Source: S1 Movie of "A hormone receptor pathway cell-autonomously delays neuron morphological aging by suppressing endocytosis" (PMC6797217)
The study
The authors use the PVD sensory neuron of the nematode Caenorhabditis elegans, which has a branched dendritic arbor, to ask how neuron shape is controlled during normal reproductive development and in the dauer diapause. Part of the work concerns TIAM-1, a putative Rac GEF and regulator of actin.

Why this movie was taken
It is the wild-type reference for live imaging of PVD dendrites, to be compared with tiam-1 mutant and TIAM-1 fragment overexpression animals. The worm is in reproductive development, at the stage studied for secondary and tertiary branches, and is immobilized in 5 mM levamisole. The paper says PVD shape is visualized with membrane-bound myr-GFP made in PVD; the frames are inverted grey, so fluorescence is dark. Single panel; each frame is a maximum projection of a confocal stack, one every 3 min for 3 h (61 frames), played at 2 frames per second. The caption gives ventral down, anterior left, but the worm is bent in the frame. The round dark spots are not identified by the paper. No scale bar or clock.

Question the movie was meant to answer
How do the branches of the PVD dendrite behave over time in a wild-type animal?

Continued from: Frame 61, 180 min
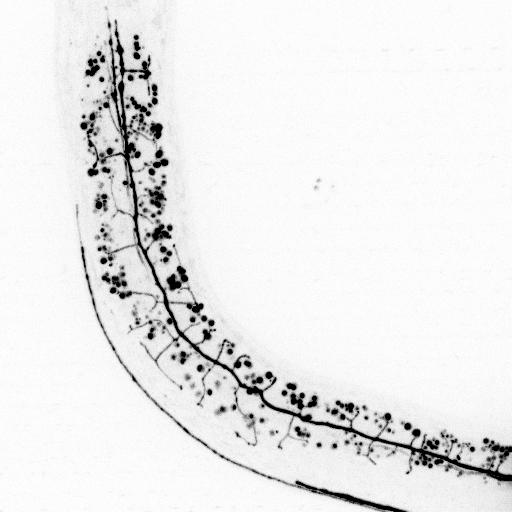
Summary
PVD builds its arbor by sending side branches from a stable primary dendrite. In other work these are actin-driven: epidermal SAX-7 and MNR-1 with muscle LECT-2 act through DMA-1, HPO-30, TIAM-1 and the WAVE complex (PMC5079751, PMC8290545); only PVD membrane is labelled here. At 0 min the primary spans the field with sparse, mostly short branches and one young ventral tertiary. By 6 min that tertiary is about a third longer, while several stubs shrink by 12; from 24 to 63 min PVD adds branches at many independent sites. Around 63–78 min a dorsal secondary at the large bead turns into an anterior tertiary. From 84 to 105 min several ventral branches fork into T shapes, though some forks are lost and rebuilt. At 126 min a second dorsal branch makes a posterior arm that lasts, and the older tertiary grows by about a third between 126 and 150 min. From about 141 min body movement accounts for much of the apparent change, but the main longitudinal arms persist to 180 min and new growth continues: a dorsal spur starts at 156 min and more than doubles by 180. The primary never fragments.

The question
In wild type, PVD branches are highly dynamic: they extend, turn, fork, withdraw and regrow within minutes, and neighbours behave independently. Growth outweighs loss, so a sparse arbor (0 min) becomes a set of unequal T-shaped branches (120–180 min). The frames at 63–78 min show a dorsal tertiary forming and persisting, those at 84–105 min a small ventral branch losing its tip and forking again, and those at 126–132 min a fork cutting back one arm while extending the other. The movie answers the descriptive question clearly for large ventral branches, but partly for fine and dorsal ones, because spots, body roll and the second strand confuse them. Two tiam-1 mutants imaged the same way end with few, short side branches, but so few animals give no rates.

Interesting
Withdrawn branches regrow from retained bases. The small ventral branch withdrew its longitudinal tip between 84 and 96 min, had a new prong at 99 and a fork by 105. The base may keep actin regulators or adhesion. I am confident of the regrowth, not the cause; co-image an actin reporter and DMA-1, and test whether regrowth sites exceed chance.

Arms can shrink while facing a neighbour without touching it. At 126 min one pointed at the curved posterior branch, with a gap about as wide as the arm still open; by 129 it was half as long. Self-avoidance in PVD is described as retraction after contact (PMC6605669), so ordinary instability is simpler here, and a dorsal arm stayed close to its neighbour. Confidence in self-avoidance is low; image faster, in wild type and mutants such as *unc-40* or *unc-6*.

The round spots brighten strongly, nearing the display limit by about 50–60 min, while background and body tissue stay constant, so rescaled contrast does not explain it. Spots also brighten in both companion movies, including in an animal whose PVD is not visible. They are probably gut granules, which fluoresce in the GFP channel and respond to blue light within seconds (PMC12610399). The rise is clear; whether light dose, levamisole or stress causes it is unknown. Use worms without the reporter and controls imaged less often.

